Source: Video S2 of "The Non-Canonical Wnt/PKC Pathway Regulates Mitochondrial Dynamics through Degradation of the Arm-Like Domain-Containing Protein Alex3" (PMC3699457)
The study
The authors express Alex3, a mitochondria-targeted protein with Arm-like domains, in cultured human HEK293 cells and test whether Wnt proteins and kinases linked to Wnt signalling affect the protein and the mitochondria.

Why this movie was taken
It is one of four live recordings comparing mitochondria in control cells, cells expressing Alex3-GFP, cells expressing Alex3-GFP with Wnt1, and the latter treated with the PKC activator TPA. This one is the Alex3-GFP condition, without Wnt1 or TPA. HEK293T cells were filmed 24 h after transfection at 37°C on a confocal microscope with a 63x objective. Green is Alex3-GFP, which the authors use to follow mitochondria; no other colour is evident in the first and last frames. Single panel. Stacks of 5 images were taken every 6 s; how they were combined is not stated. The caption gives 7.5 min, which fits 75 frames. No clock or scale bar is visible in the first and last frames. Identified from file order and caption; the green signal fits, but other conditions also contain Alex3-GFP.

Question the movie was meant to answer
How are mitochondria distributed in cells expressing Alex3-GFP, and how much, if at all, do they move over several minutes?

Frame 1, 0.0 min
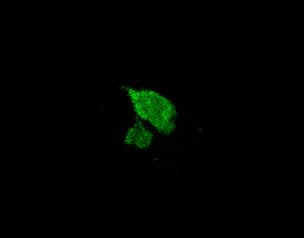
Two transfected HEK293T cells carry Alex3-GFP, a fusion protein that reports mitochondria only as far as it sits on them; the Armcx family it belongs to is enriched on mitochondria but also found in cytosol and nucleus (PMC4776218). In neurons Alex3 binds Miro and Trak2, which couple mitochondria to kinesin motors on microtubules (PMC4776218). Normally those motors, with dynein pulling the other way, spread mitochondria through the cytoplasm while fission and fusion reshape them. Extra Alex3 could shift that balance: in HEK293 cells it has been reported to make mitochondria aggregate or tether (PMC4776218). This recording, without Wnt1 or TPA, shows how Alex3-loaded mitochondria are placed and how far they travel.

At the start, Alex3-GFP fills both cell bodies rather than gathering in one compact clump. The large cell, which tapers into a thin, faintly labelled process, is brighter than its smaller neighbour, probably because it expresses more fusion protein. Brighter patches lie near its tapered end and opposite margin, and beyond that margin a shallow notch sets off a dimmer lobe at the broad end. The smaller cell looks granular, almost two-lobed, and sends a faint extension to the large cell's flank. No separate mitochondria or clear nuclear gap can be resolved, so dense mitochondria above and below the nucleus, or some fusion protein free in the cytosol, remain possible. Movement cannot be judged yet.

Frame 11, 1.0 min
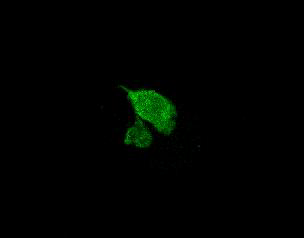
The Alex3-loaded mitochondria, as far as this signal reports them, keep their overall arrangement through the first minute, with no collapse into a clump and no bulk shift toward either end of the large cell. The brighter zones near its tapered end and opposite margin stay in place, so they are probably real accumulations; the dimmer region between them also persists and may be where the nucleus excludes mitochondria. In other cells, motors can carry a mitochondrion several micrometres in a minute, so any transport here is either limited or balanced in both directions. The fine grain changes between frames too erratically to follow single organelles, leaving short movements undecided.

The cell edges change more. The smaller cell's extension to its neighbour becomes more strongly labelled by 0.8–1.0 min, probably as it thickens or spreads over the flank. The large cell's thin process bends and then straightens, probably through actin or membrane-tension changes. Its faint, fairly continuous signal could be a slender mitochondrion or Alex3-GFP outside mitochondria, so its bending is not evidence of mitochondrial transport.

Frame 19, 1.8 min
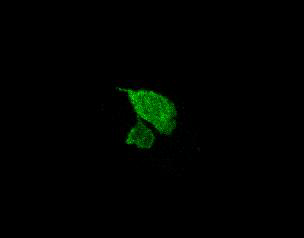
Alex3-GFP in the smaller cell begins to gather along the margin facing away from its neighbour. From about 1.4 min the side lobe and a second patch just above it brighten, by roughly 40% and 30% at 1.8 min, while the rest of the cell dims slightly and its average signal stays steady. Motors could be drawing mitochondria to that side, for instance around a centrosome. Yet the outline also changes now: the two-lobed cell becomes rounder and edges toward the large cell's broad end, so thickening of that margin, or a nucleus turning into view and pushing labelled cytoplasm aside, would look similar.

A dimmer, rounded centre appears in the same frames inside a brighter rim. This probably marks the nucleus, with Alex3-GFP in the surrounding cytoplasm, though it does not separate mitochondrial from cytosolic protein.

The large cell shows no such change. Its accumulations at the tapered end and toward the opposite margin persist on either side of the dimmer zone, as expected if mitochondria are crowded or tethered around a nucleus; motors moving cargo both ways in balance could look the same. Its process swings outward and straightens again, ending with a brighter spot near its tip. The spot could be a mitochondrion, but no travel along the process can be traced.

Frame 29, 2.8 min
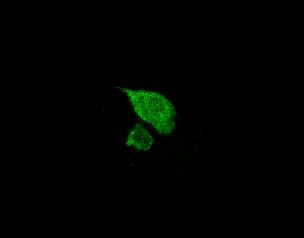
The smaller cell is drawing back from its neighbour. At 1.8 min a faintly labelled extension reaches the large cell's flank; it thins to a weak strand by about 2.5 min and ends as a short stub with a dark gap beyond. Meanwhile the body rounds and shifts slightly away, reversing its earlier drift. Actomyosin contraction and loss of adhesion probably drive this, although a thin extension leaving the imaged depth could also seem to vanish.

Its gathering of Alex3-GFP on the side margin completes by about 2.4 min. The side lobe and a compact patch above it then stand at about twice the cell's median signal, and the whole margin is about a third brighter than the rest, whose dim centre is now more clearly ringed. Both patches move with the body as it retreats, so they may be mitochondrial clusters carried along rather than transported.

In the large cell, Alex3-GFP keeps its broad distribution without net redistribution. The base of its process becomes broader and more labelled while the outer part stays faint, probably through a change in shape; the earlier spot near the tip cannot be followed as a moving mitochondrion.

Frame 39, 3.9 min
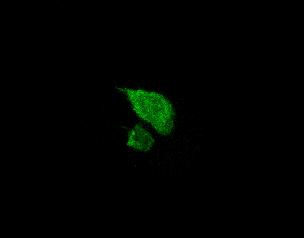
The smaller cell offers the best test of mitochondrial movement so far. Its compact Alex3-GFP accumulation beside the nucleus, just above the labelled side lobe, holds its place against the cell margin from 2.8 to 3.9 min, keeping its distance from the lobe while its brightness rises and falls. After the earlier gathering, it now behaves like a tethered mitochondrial cluster, or one whose opposing motor pulls cancel, though an aggregate of overexpressed protein would look the same.

The cell edges are livelier. The smaller cell stops withdrawing: its stub persists without re-forming the bridge, its rounded outline becomes more angular, and a faint thread appears beside it on the flank, possibly a filopodium or retraction fibre. The large cell's process bends outward, looks briefly forked near 3.6 min, and straightens again. Its broad-end lobe, beyond the shallow notch, has grown dimmer relative to the body since the start, probably as that edge thins or loses labelled cytoplasm. Actin and membrane tension probably drive these changes. Elsewhere in the large cell, Alex3-GFP shows no net redistribution.

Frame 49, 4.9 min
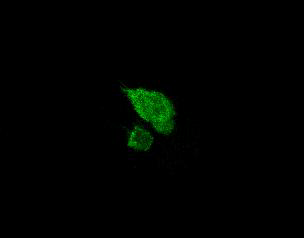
The Alex3-loaded mitochondria remain in place while the cell edges keep changing. In the smaller cell, the compact accumulation beside the nucleus holds its position against the margin to 4.9 min, well over two minutes after it gathered, and the side lobe below it stays labelled. This strengthens the case for tethering or balanced motor pull, although an immobile aggregate of fusion protein still fits.

In the large cell, the shallow notch in the outer margin, present since the start, still sets off the dimmer lobe at the broad end, with no further deepening. The brighter Alex3-GFP zone stays just inside it, beside the probable nucleus, a little weaker than at first. The lobe may be thinner or poorer in mitochondria; contraction of the actin cortex could hold the notch, but no stream of signal enters or leaves it.

The process forks near 4.4 min, shortens by 4.7 min and ends as two faint strands, probably through actin-driven retraction and extension.

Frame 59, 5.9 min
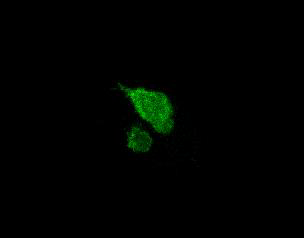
The smaller cell's labelled margin weakens slightly after holding steady for three minutes. The side lobe dims by about a tenth, and the compact accumulation flickers lower by up to a quarter between 5.6 and 5.9 min without leaving its place. No signal leaves along a track, so the margin has probably thinned or tilted within the imaged depth, or the cluster has loosened locally; a long-range run is not supported. Its brightness has fluctuated before, so lasting dispersal is uncertain. Short threads also spread from the flank beside it.

The large cell's process is the most active part. It rejoins as one longer strand by 5.2–5.4 min, then splits again by 5.9 min, and its base broadens and carries more Alex3-GFP. Probably the tapered end is pushing labelled cytoplasm, possibly with mitochondria, into the process. A labelled band that has lined the flank facing the neighbour since the start brightens modestly, with a patch strongest near 5.7 min; local gathering or an edge thickening as that flank straightens would both fit. The opposite shoulder becomes more angular, probably through cortical tension. Elsewhere Alex3-GFP shows no net redistribution.

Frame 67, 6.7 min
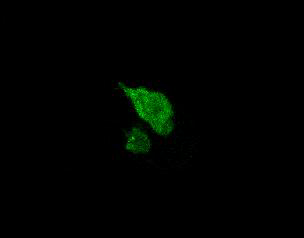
The smaller cell's compact Alex3-GFP accumulation brightens again by 6.0 min and stays distinct to 6.7 min, so its dimming at 5.9 min was not lasting dispersal; it more probably dipped out of the imaged depth. It shifts away from the large cell by about a tenth of its cell's width, while the side lobe and cell body move the same way by roughly half to two-thirds as much. Most of that displacement is therefore probably carriage with the cell. The small remainder brings it slightly toward the lobe and could reflect local deformation or a short pull by motors; tethered mitochondria or an aggregate still both fit. A thin thread persists on the flank above it, perhaps a retraction fibre.

In the large cell, a rounded dim zone toward the outer margin recurs from 6.0 min, bordered by stronger signal, which supports a nucleus surrounded by Alex3-loaded mitochondria. The labelled band on the facing flank persists, with no traceable movement. The process rejoins into one strand and its base continues to fill, by about a quarter more signal at 6.7 min, probably through edge remodelling that carries labelled cytoplasm with it.

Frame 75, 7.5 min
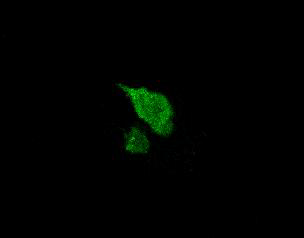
The large cell's Alex3-loaded mitochondria end the recording much as they began: spread through the cell body around a dim probable nucleus, with no gathering into one clump and no net shift in 7.5 min. The band on the facing flank only flickers, while the tapered end brightens modestly.

The smaller cell does not end as it began. Its compact accumulation, gathered in the first two and a half minutes, peaks locally near 6.8 min, then dims slightly to a short oblique streak at 7.5 min. It now lies a little nearer the side lobe and farther inside the margin, while the lobe has lost some of its earlier brightness. It may be a tethered mitochondrial cluster turning or loosening slightly, though its brightness has dipped and recovered before and an aggregate still fits.

The edges remain the mobile part. The smaller cell tapers toward its neighbour and its flank threads persist. The large cell's process keeps its broadened, labelled base as its tip swings outward, probably through actin and membrane tension.

Long-range transport was therefore not detected, but short runs could be missed, and a cell in which separate mitochondria can be followed is needed to show whether Alex3 itself restrains movement.

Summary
In neurons Alex3 binds Miro and Trak2, which link mitochondria to microtubule motors (PMC4776218), so extra Alex3 could alter where mitochondria settle and how far they travel. Here two HEK293T cells keep Alex3-GFP spread through their bodies from 0.0 to 7.5 min, with no collapse into one clump. The large cell keeps its pattern, with stronger signal at the tapered end and along its margins around a dimmer, probably nuclear zone. The smaller cell changes: between about 1.4 and 2.4 min its signal gathers on the margin away from its neighbour, forming a bright side lobe and a compact accumulation, as a dim ringed centre emerges. The accumulation then holds to about 5.2 min, dips near 5.9 min, recovers by 6.0 min and ends as a short streak at 7.5 min, shifting mostly with the cell.

The cell edges change more. The smaller cell's extension toward its neighbour strengthens by 1.0 min and is lost by 2.8 min. The large cell's process repeatedly bends, splits and rejoins, and its base broadens and fills from about 5 to 6.7 min. Actin and membrane tension probably drive these changes.

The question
The movie answers this partly. Alex3-GFP is distributed broadly through both cells, with local accumulations but no single compact cluster. In the large cell that pattern persists throughout; in the smaller cell it shifts to one side by about 2.4 min, which could be mitochondria gathering or a change in cell shape or nuclear position. No long-range transport is detected. Single mitochondria are not resolved, so short runs, balanced traffic and fission or fusion could be missed, and the signal may include cytosolic protein or aggregates. In the control recording, mitochondria appear as separate strands around dark nuclei and visibly rearrange: pattern similarity falls to about 0.35 after 2.4 min, against about 0.7 in the large cell here. That fits less movement with Alex3, but the control uses another label, and the smooth pattern here may partly reflect cell thickness, which would also stay constant. The data support no long-range redistribution, not immobility, and do not show that Alex3 causes the stability.

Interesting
1. The smaller cell loses its faint link to the large cell between 1.8 and 2.8 min. It could be a retracting adhesive extension or, less likely, a remnant of division. Loss of the visible link is fairly certain; its nature is not. A membrane dye with a full-depth stack would show whether it breaks, and a midbody marker would test its origin.

2. The smaller cell's side lobe and compact accumulation brighten together by about 2.4 min, to roughly twice the cell's median signal, and outlast its retreat. Mitochondria may be gathered and anchored near a microtubule-organising centre. The asymmetry is fairly certain, the anchoring speculative. A mitochondrial matrix marker would distinguish organelles from aggregates; centrosome labelling and nocodazole would test anchoring, and a nuclear stain would test whether the nucleus turned.

3. The large cell's broad end is a dimmer lobe behind a shallow notch from the start, and it dims further relative to the body by about 3.9 min. It could be a mitochondria-poor protrusion, or simply thinner. The dimming is fairly certain, mitochondrial exclusion weakly supported. A cytosolic volume marker, an actin reporter and a mitochondrial marker would separate these.

